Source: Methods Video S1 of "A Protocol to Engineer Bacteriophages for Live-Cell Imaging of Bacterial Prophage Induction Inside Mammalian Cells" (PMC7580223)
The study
The authors describe how to build fluorescent life-cycle reporters into the genome of a lysogenic phage (lambda) by assembly in yeast, make E. coli lysogens carrying the engineered prophage, and image prophage induction in bacteria alone and inside macrophages.

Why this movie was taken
It is part of the functional check of the reporter on agarose pads. The bacteria are E. coli lysogens of lambda-mKate with wild-type cI repressor, with no norfloxacin treatment according to the caption; the companion movie shows treated cells. The exact E. coli strain is not stated for this movie. Single panel: phase image (grey) shows the bacteria; red is mKate2, placed in the phage late lysis operon, so it reports expression of the late lysis transcript. Imaged at 37°C; the printed clock (hours:minutes) runs from 00:00 to 05:55. The protocol text gives 10 min intervals, but the interval of this movie is unsure. Scale bar 10 µm.

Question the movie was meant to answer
Without an added inducer, do any lysogens switch on the phage lysis reporter, and if so how many, when, and what happens to those cells?

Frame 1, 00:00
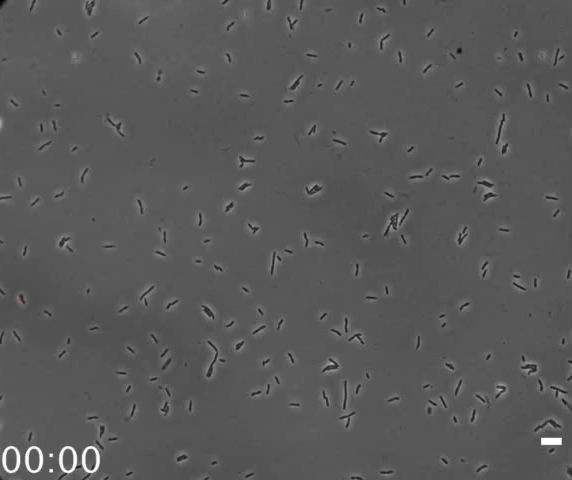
Each of these E. coli carries a dormant lambda genome in its chromosome, and whether the cell lives depends on the phage repressor, CI. While CI holds the early promoters shut, the prophage is copied passively with the host. From other work, DNA damage activates RecA, which drives CI to cleave itself; the antiterminator N, then Q, allow transcription through to the late operon, whose holin and endolysin genes eventually burst the cell. mKate2 sits in that late operon, so its signal marks a cell well past the decision, with some lag for protein maturation. With wild-type CI and no norfloxacin, the movie asks how often the switch flips spontaneously, presumably through sporadic replication damage.

At the start, nearly the whole population is lysogenically silent: the dispersed, phase-dark, intact rods show no detectable mKate2. Many are single or paired, some pairs apparently still joined after division, leaving room for microcolonies. A few are much longer, either unseparated chains or filaments; SOS-blocked division is possible but unproven. One cell near the left edge already carries mKate2, so it probably began induction before imaging, although an autofluorescent dying cell cannot be excluded from one frame. Lysis there would support the first reading.

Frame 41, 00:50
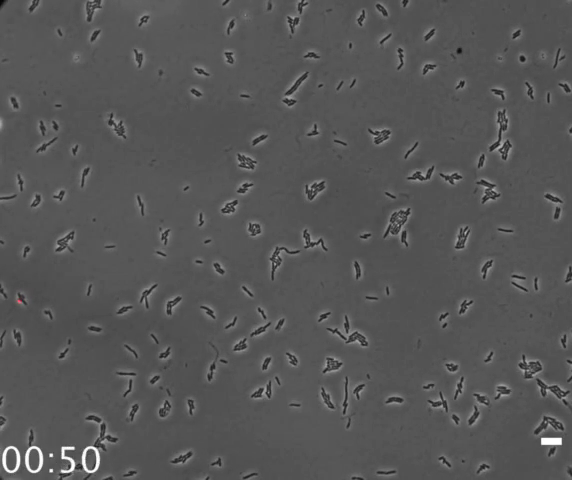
Most lysogens are growing with CI repression apparently intact: rods elongate and divide, and daughters slide alongside one another into small microcolonies, so the prophage is presumably copied with the host. Growth is uneven, since some isolated rods barely lengthen, perhaps still in lag. Several long cells divide or contain division sites, which favours unseparated chains over persistent SOS filaments, at least for those.

A few cells die. One isolated rod in the lower right shortens at about 00:20 and is a pale ghost by 00:35, its cytoplasm lost. Part of a long chain left of centre empties to a thin remnant by 00:30 while its neighbour stays dark, and a rod lying across another near the bottom turns pale by 00:20. A rod in the upper right rounds up within the first 15 minutes but stays phase-dark. Rounding and abrupt emptying fit endolysin weakening the wall, but none of these cells shows detectable mKate2. Immature or dim reporter could explain that; so could death unrelated to phage. The one mKate2-positive cell persists beside growing rods, and its peak signal roughly doubles by 00:50. That favours recent late-operon expression, with reporter still being made or maturing, over the fixed autofluorescence of a dead cell. It has not lysed, and no new positive cell appears.

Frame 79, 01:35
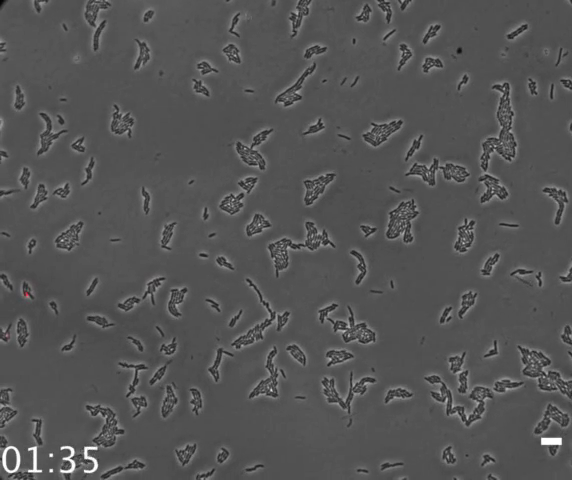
Lysogeny holds in nearly every growing cell: the larger microcolonies roughly double in 45 minutes, and their tightly packed daughters carry no detectable mKate2, so CI repression is evidently being inherited through division. Across the whole field the bacterial area rises only about 1.6-fold, because some isolated rods have still barely elongated by 01:35. That weakens my earlier suggestion of simple lag; they are more probably dormant or damaged, though without reporter signal they give no sign of induction.

Two more reporter-negative cells empty. The rounded cell in the upper right keeps its dark, spherical form until 01:25 and vanishes by 01:30, as a wall-less cell would if its remaining envelope finally burst. One elongated rod in a small group near the right edge stays dark until 01:25, then is a thin, pale outline by 01:35. Neither shows visible mKate2, so prophage lysis remains only one explanation.

The original mKate2-positive cell stays bright among growing neighbours. In other work, thermally induced lambda lysogens lyse after about 65 minutes (PMC3166277). This cell has carried reporter for at least 95 minutes, so its lysis is delayed or stalled; the earlier rise in signal makes autofluorescence less likely. A second, dim signal appears in a cell group at the left edge by 01:15. That group was already partly in view without signal, so late transcription starting is more likely than drift.

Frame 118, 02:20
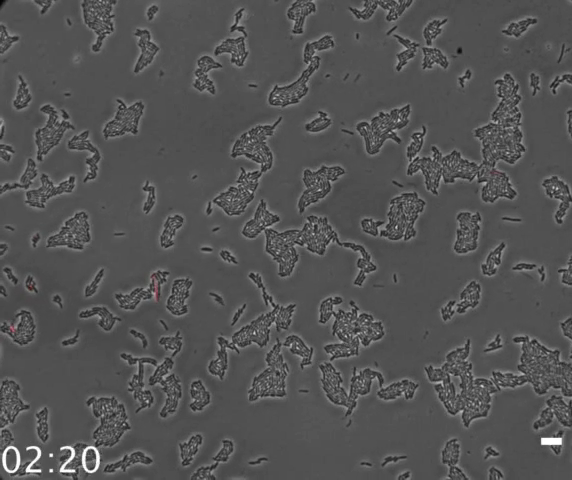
A lysogen now switches on the late operon within view, the clearest spontaneous induction so far. In a small microcolony left of centre, no mKate2 is visible at 01:35; a faint signal appears by about 01:50 and strengthens several-fold through 02:20. The positive cell is a filament roughly 10 µm long, apparently about twice the length of its siblings; a short, weaker positive stretch at its upper end is set apart by a dim gap and is probably a second cell. Failure to divide fits SOS-induced SulA or lambda's Kil, both known FtsZ inhibitors (PMC3961180). Sporadic DNA damage is therefore a plausible trigger, since adjacent siblings sharing its recent ancestry and pad stay silent. The mKate2 remains within the cell outline, so lysis is not yet evident.

At the left edge the first positive cell meets a different fate. After at least 130 minutes with reporter, it loses more than half its signal between 02:10 and 02:15 and most of the rest by 02:20, while the cells there stay phase-dark. So sudden a loss, with other positive cells unaffected, argues against bleaching. A breached envelope letting mKate2 out is plausible, but no pale ghost is seen; quenching in an acidified, dying cell or a shift out of focus could also explain it. The second left-edge signal strengthens sharply from 01:40 and persists, confirming a real late-operon switch.

Another thin mKate2-positive cell appears by 02:10 where two upper-right microcolonies meet. Elsewhere growth continues without reporter. Several isolated rods make little progress, but one has slowly lengthened, so my "dormant or damaged" reading does not fit it.

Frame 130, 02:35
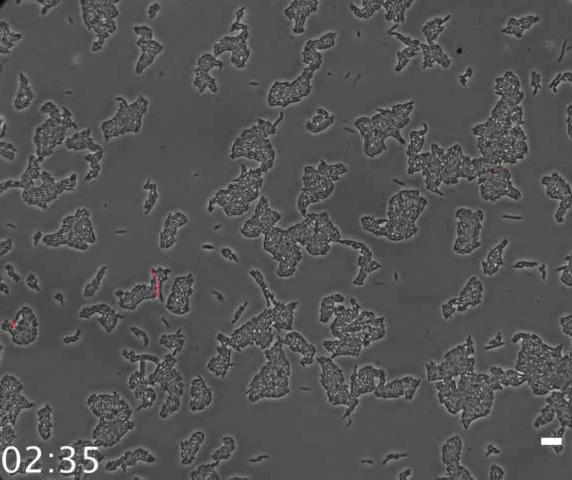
The induced filament in the left-of-centre microcolony keeps expressing the late operon without bursting: mKate2 strengthens along most of its length and stays inside the cell outline. The filament and the weaker positive stretch at its upper end now lie straighter as the cells around them shift. It has carried visible reporter for about 45 minutes. Because mKate2 needs time to mature, late transcription must have begun earlier still. Holin has therefore probably not yet reached the level that triggers membrane opening, though an induction stalled before lysis would look the same so far. The filament barely lengthens and no division is clear within it.

The thin positive cell between the upper-right microcolonies and the lower of the two left-edge signals persist. The other left-edge cell, in the small group above it, has lost almost all that remained of its signal, completing the drop that began at about 02:15. No pale ghost is left behind, so the loss fits reporter escaping from, or being quenched in, a failing cell better than a classic burst, and a focus change is not excluded. Silent lysogens keep enlarging their microcolonies, and no new positive cell is evident: induction remains rare.

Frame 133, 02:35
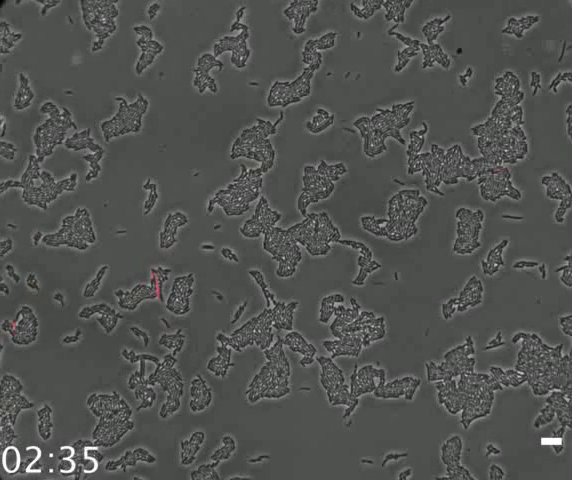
The system has not moved on: the clock still reads 02:35, and the microcolonies keep the same outlines and cell arrangement. The induced filament left of centre is still intact, with mKate2 inside it. Its slightly sharper signal is an image-compression difference, not a new burst of late transcription, and the faint speck over the neighbouring colony is not evidence of another induced cell or of released reporter.

The thin positive cell between the upper-right microcolonies and the persistent left-edge signal are also unchanged, and the surrounding lysogens remain silent. Because no time has passed, this adds nothing to the delay before lysis. Whether the filament is still building up holin or has stalled short of bursting remains open.

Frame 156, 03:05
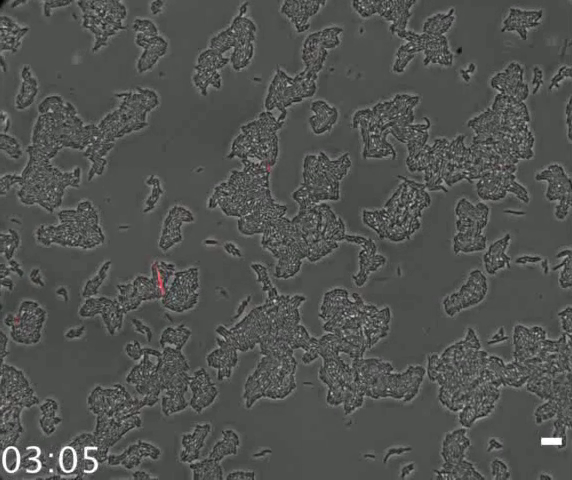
A second lysogen appears to start late transcription within view: mKate2 emerges at about 02:50 where two central microcolonies meet and is stronger by 03:05. Its neighbours stay silent, so this again looks like a private event in one cell, probably sporadic damage, rather than a signal spreading through the colony.

The induced filament left of centre remains unburst and brightly positive, now about 75 minutes after its reporter first appeared. Lambda lysis in other work usually follows induction by about an hour, so my earlier reading that holin was merely still accumulating is weaker; a delayed or stalled lysis is now more likely. Its upper end is dimmer than the rest, perhaps a separate cell.

The thin upper-right positive cell fades almost completely, and the left-edge signal also dims. Lysis could release mKate2, but no ghost is resolved, so bleaching or focus remains possible. Silent lysogens keep dividing, and neighbouring microcolonies merge.

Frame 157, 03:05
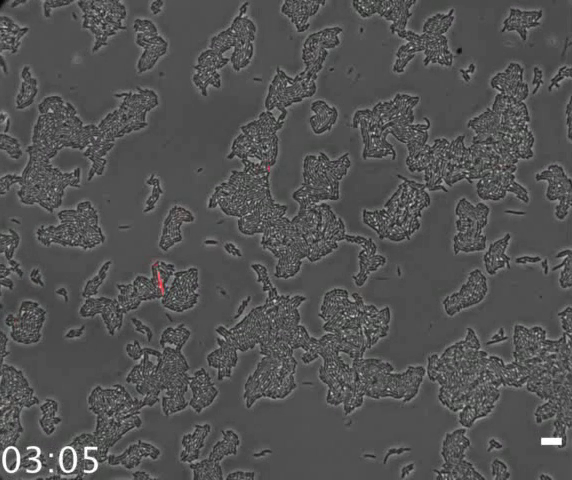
The lysogens have not moved on: the clock still reads 03:05, and every microcolony keeps its outline and cell arrangement. The induced filament left of centre is still unburst with mKate2 inside it, and the second, central positive cell persists, so this adds nothing to the delay before lysis. The cells are resolved more crisply here, and the dim upper patch looks separated from the bright filament by a darker gap. That favours a separate, weakly expressing cell, though it is not a division seen happening.

The crisper view also clarifies the left edge. The remaining left-edge signal is now less than half of what it was at 03:00, while the filament and central cell look brighter in this same view, so compression alone does not explain the fall. After almost two hours with reporter, this cell has probably lost mKate2 within the last few minutes, as the other left-edge cell did at about 02:15. Envelope failure could release it, but no ghost is resolved, so lysis is not established. A faint tint over the small colony above the filament could be weak new expression, but it is too slight to call.

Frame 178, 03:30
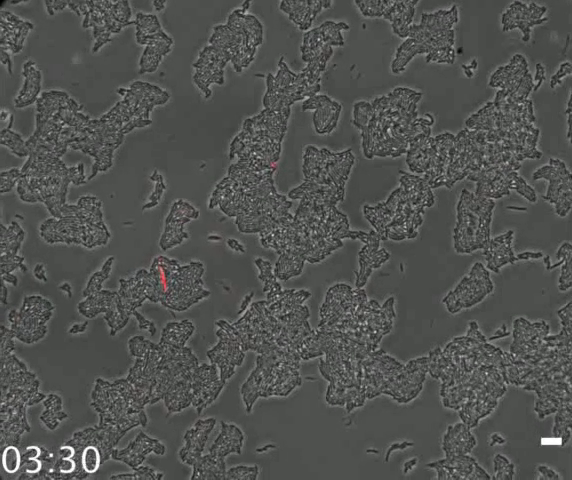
The induced filament left of centre now behaves like a cell that has stopped growing without bursting. Its mKate2-bright length barely changes in 25 minutes, while silent siblings expand around it and close the gap to the colony on its right. Its total reporter, which had climbed steeply until about 03:00, has also levelled off. About 100 minutes after its reporter appeared, it keeps its outline and contents. That further favours a stalled or defective lysis programme, for example too little holin or a cell whose metabolism has failed. A retained, stable mKate2 pool need not mean late transcription continues. The dim patch at its upper end stays separate.

The central positive cell also stays unburst, about 40 minutes after its signal emerged, and neither induction has spread to neighbours. The tint in the small colony above the filament persists and strengthens near its upper end, so weak late expression there is now more likely than flicker.

Elsewhere lysogeny holds, with repressed cells growing until microcolonies merge, while some isolated rods barely change.

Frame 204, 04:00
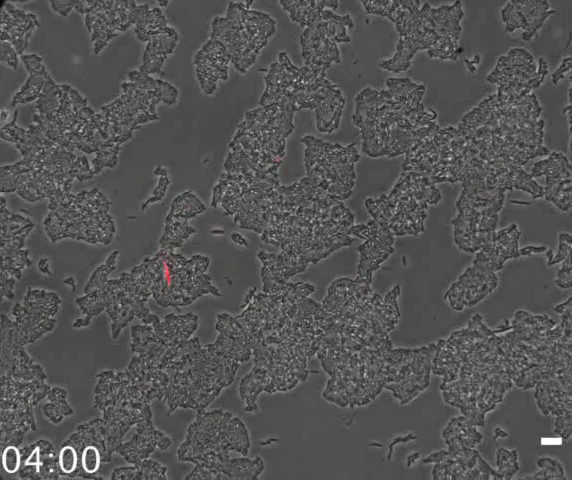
The silent lysogens keep growing, but their colonies now widen by only a modest fraction in 30 minutes, slower than the near-doubling I noted earlier. Local nutrient or oxygen depletion could slow them, and so could daughters stacking into a second layer, which would hide growth. The small colony above the induced filament reaches the filament's colony by about 03:50, and other gaps close without any clear new induction.

The induced filament stays the same length and holds its mKate2, about 130 minutes after the signal first appeared. An envelope that still retains protein argues that holin never triggered effectively, so an aborted lytic programme is increasingly likely.

The central positive cell is now about 70 minutes past first signal and dimmer, but no ghost marks its lysis. The weak signal in the small colony persists until 03:55 and almost vanishes at 04:00, too close to the flicker to call lysis. A nearby non-growing rod carries a similarly faint signal, perhaps autofluorescence.

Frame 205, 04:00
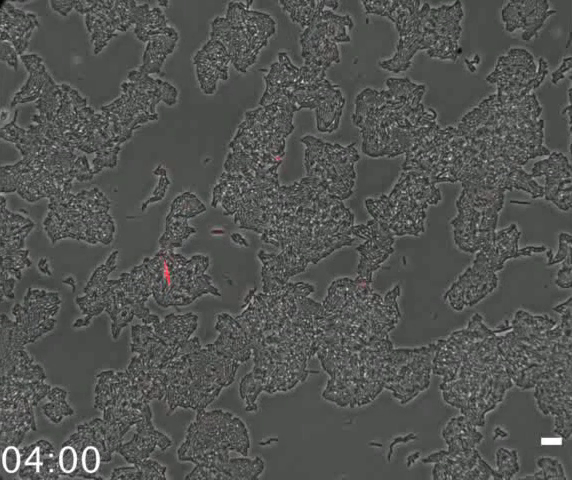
The lysogens have not moved on: the clock still reads 04:00, and microcolony outlines and cell arrangements are unchanged. The induced filament remains intact with its mKate2 inside, so this adds nothing to the delay before lysis.

The central positive cell is clearer again with no time elapsed. This corrects my last note: its dimming was compression and gives no hint of lysis or reporter loss. The weak signal in the small colony does not recover in the same clearer view, so its fading since about 03:40 is probably real, whether from loss of reporter or from burial under other cells.

The isolated, non-growing rod now shows signal along its whole length, making a real cell-associated signal more likely. Late-operon expression in an arrested cell and autofluorescence of a dying one both remain possible. A faint patch also lies where the large lower-central colony meets its upper neighbour. It could be early mKate2 from a newly induced cell, but only persistence as the clock advances would support that.

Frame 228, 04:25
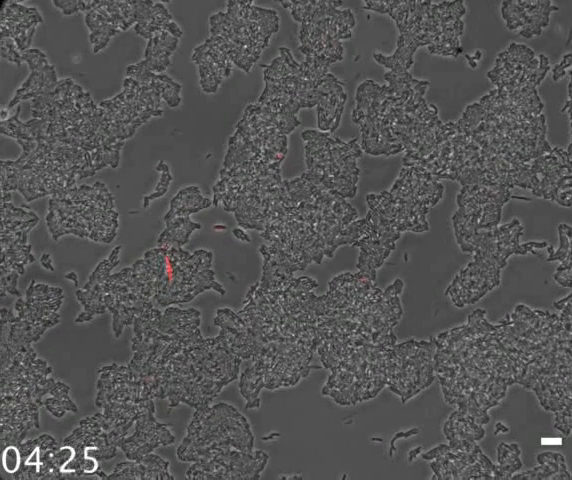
Two more lysogens probably switch on the late operon, each alone among silent neighbours. The faint patch where the lower-central colony meets its upper neighbour persists as the clock advances, so it now looks like real, early mKate2. Another weak signal appears inside the merged lower-left colony at about 04:10 and remains through 04:25. The population has multiplied, so a constant low chance of DNA damage per cell could yield these extra events without any rise in induction rate.

The induced filament still holds its mKate2 about 155 minutes after first signal, and the central positive cell remains unburst after about 95, strengthening the case for stalled lysis. The weak positive cell just beyond the filament's upper end persists, whereas the signal in the small colony has faded out. The arrested rod's signal strengthens. Other isolated rods that do not grow stay reporter-negative, so arrest by itself does not make cells glow and late-operon expression in this rod is the better reading, though autofluorescence is not excluded.

Silent neighbours do not prove that no phage was released: lysogens' CI also represses incoming lambda. Growth continues modestly, narrowing the remaining gaps between colonies.

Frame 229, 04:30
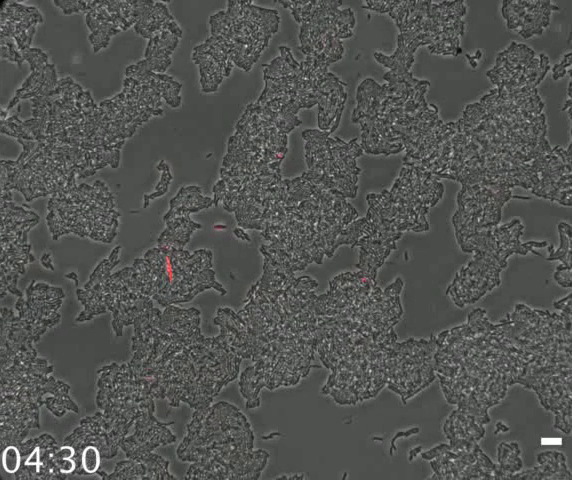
The lysogens change little in five minutes, as expected for an interval that is only a fraction of a division cycle, and no positive cell lyses. In the lower-central colony, the recently induced cell's mKate2 looks stronger and more compact, which fits continued late transcription and reporter maturation. The whole image is crisper here, though, so a real rise needs later frames to confirm it.

The induced filament keeps its length and its mKate2 about 160 minutes after first signal, still consistent with lysis stalled before the envelope opens. The arrested rod also keeps its weak signal and stays phase-dark, unlike the pale ghosts seen early on. It has therefore probably kept its cytoplasm, but that does not separate late expression from autofluorescence. The lower-left signal and the weak one beyond the filament's upper end persist, with no convincing new induction among the silent majority.

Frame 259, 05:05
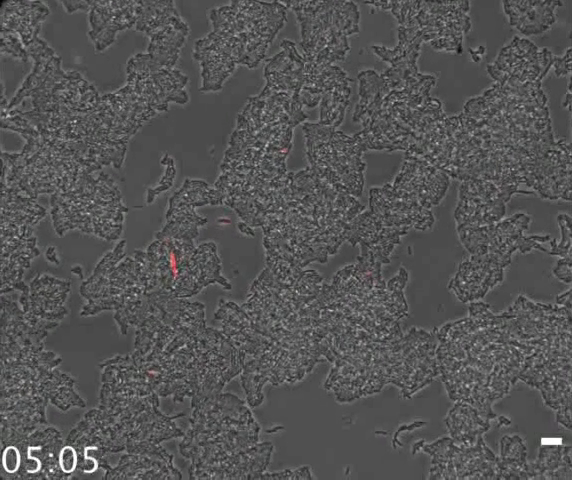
A lysogen in the merged lower-left colony now looks convincingly committed to late-operon expression. Its mKate2 is faint at 04:30, strengthens from about 04:45 and is bright and compact by 05:05, while its neighbours stay silent. About 55 minutes after first signal it has not burst, and ongoing transcription and maturation of reporter already made could both add to the rise.

The lower-central cell goes the other way, fading between about 04:50 and 05:05, so the increase I suspected at 04:30 is not supported. Roughly an hour after first signal, lysis would be timely, but without a resolved ghost, focus or compression could also explain the fading.

The induced filament still keeps its length and mKate2 after about 195 minutes, and the central positive cell after about 135. Both remain best explained by aborted or very delayed lysis.

Repressed lysogens keep growing slowly, and the filament's colony fuses more completely with the one below it.

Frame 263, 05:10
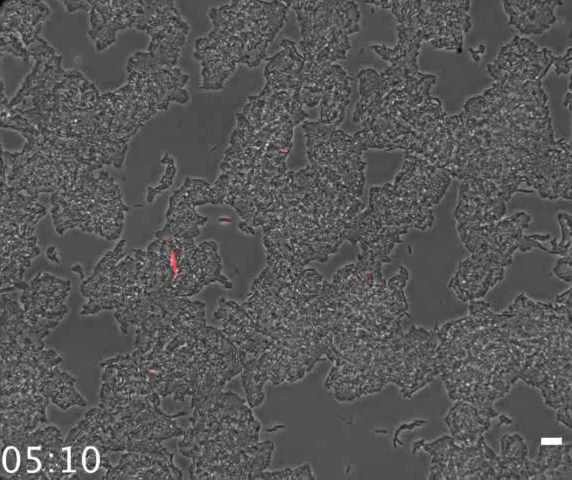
The lysogens barely advance in five minutes: colony margins hardly move, CI repression holds in the silent majority, and no mKate2-positive cell bursts. The lower-central cell still shows a weak signal at 05:10, about 70 minutes after it first appeared. That weakens my suggestion that its fading marked timely lysis, since a burst cell should lose its mKate2 quickly; low expression or a partly out-of-focus cell fits better.

The lower-left cell keeps its bright, compact reporter about an hour after first signal, so any normally timed lysis should come soon. The induced filament remains intact after about 200 minutes. Its signal now looks like two slightly offset stretches, so it could be two cells lying end to end rather than one undivided filament, but this frame is crisper and no division was seen. The faint tint beside it is too close to compression flicker to indicate released mKate2 or newly induced neighbours.

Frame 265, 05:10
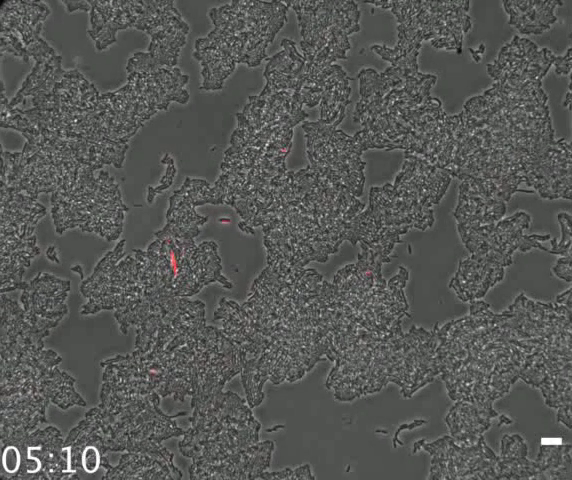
The lysogens have not moved on: the clock still reads 05:10, and colony margins and gaps are unchanged, so nothing is added to the delay before lysis. The induced filament is still intact with its mKate2 inside. In this crisper view its signal runs as one nearly continuous, slightly kinked stretch, which weakens my last suggestion of two cells lying end to end.

The weakly positive cell beyond the filament's upper end and the lower-central cell both resolve into compact spots. That supports real, low reporter content held within single cells, and argues further against the lower-central cell having burst, but the sharpening is not new late transcription. The faint tint beside the filament partly shifts with no time elapsed, so it remains no evidence of released mKate2 or induced neighbours. The arrested rod and lower-left cell also keep their signal.

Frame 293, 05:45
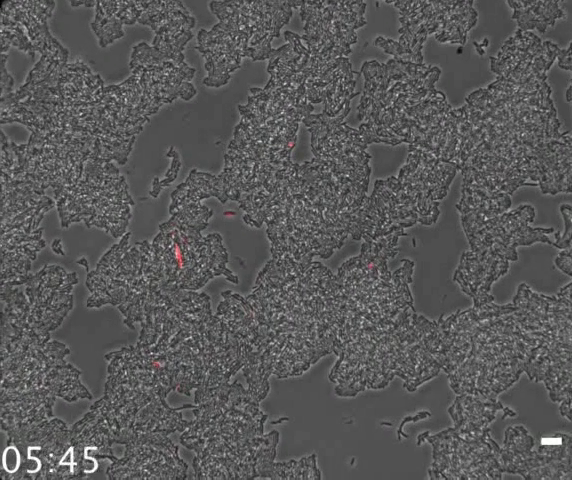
The lower-left lysogen that committed to late-operon expression has now missed its expected lysis too: about 95 minutes after first signal, its mKate2 is still compact and cell-bound. Such delays are common with this reporter phage: in the companion movie of norfloxacin-treated lysogens, many positive cells likewise keep mKate2 for hours. There, however, a few bright cells do empty into ghosts roughly an hour or slightly more after first signal, so the phage can still lyse its host. Slow-growing cells may make holin slowly, or their membranes may stay energised enough to delay triggering. The induced filament (about 235 minutes), central cell (about 175) and weak lower-central cell also remain unburst, but any cell that lysed before mKate2 matured would be missed.

Beside the filament's upper end, a faint patch becomes distinct by about 05:25 and persists to 05:45, so my dismissal of that tint as flicker was too strong. Weak late expression in a neighbour is plausible; the intact, undimmed filament argues against leaked reporter. Two further weak signals appear at about 05:40 and remain at 05:45: one below the lower-left cell, at the edge of a small gap, and one in the merged colonies below the gap that holds the arrested rod. Either could be a newly induced cell, but both are too recent to be sure.

Silent lysogens advance only slightly into the remaining gaps, so outward growth has become slow, probably through crowding or nutrient limitation.

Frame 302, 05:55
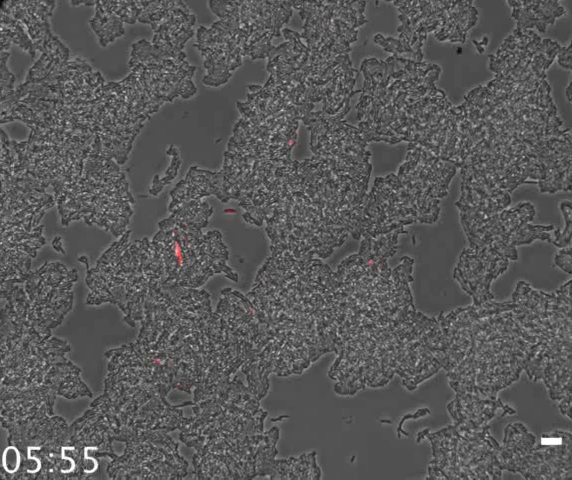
The recording ends with lysogeny holding in almost every cell: of the thousands of lysogens descended from the starting rods, only about ten show any mKate2, most of it weak. The speck below the lower-left cell, at the edge of a small gap, persists through 05:50 and 05:55, so weak late-operon expression there is now more credible. Its apparent splitting into two is too slight to call a second cell. The other recent signal, in the merged colonies below the arrested rod, strengthens by 05:55, so another lysogen is probably switching on as the movie stops.

None of the positives still glowing bursts. The induced filament keeps its outline and mKate2 about 245 minutes after first signal, the central cell after about 185 and the lower-left cell after about 105. The faint signal beside the filament remains but changes shape, so its cell of origin is uncertain.

Without inducer, then, the reporter does switch on, rarely and in scattered cells, consistent with sporadic CI failure. Two early left-edge positives lost their mKate2 suddenly, at about 02:15 and 03:05, without leaving a visible ghost. Those are the movie's best candidates for envelope failure, but they do not prove lysis, and whether any induction released phage remains untested.

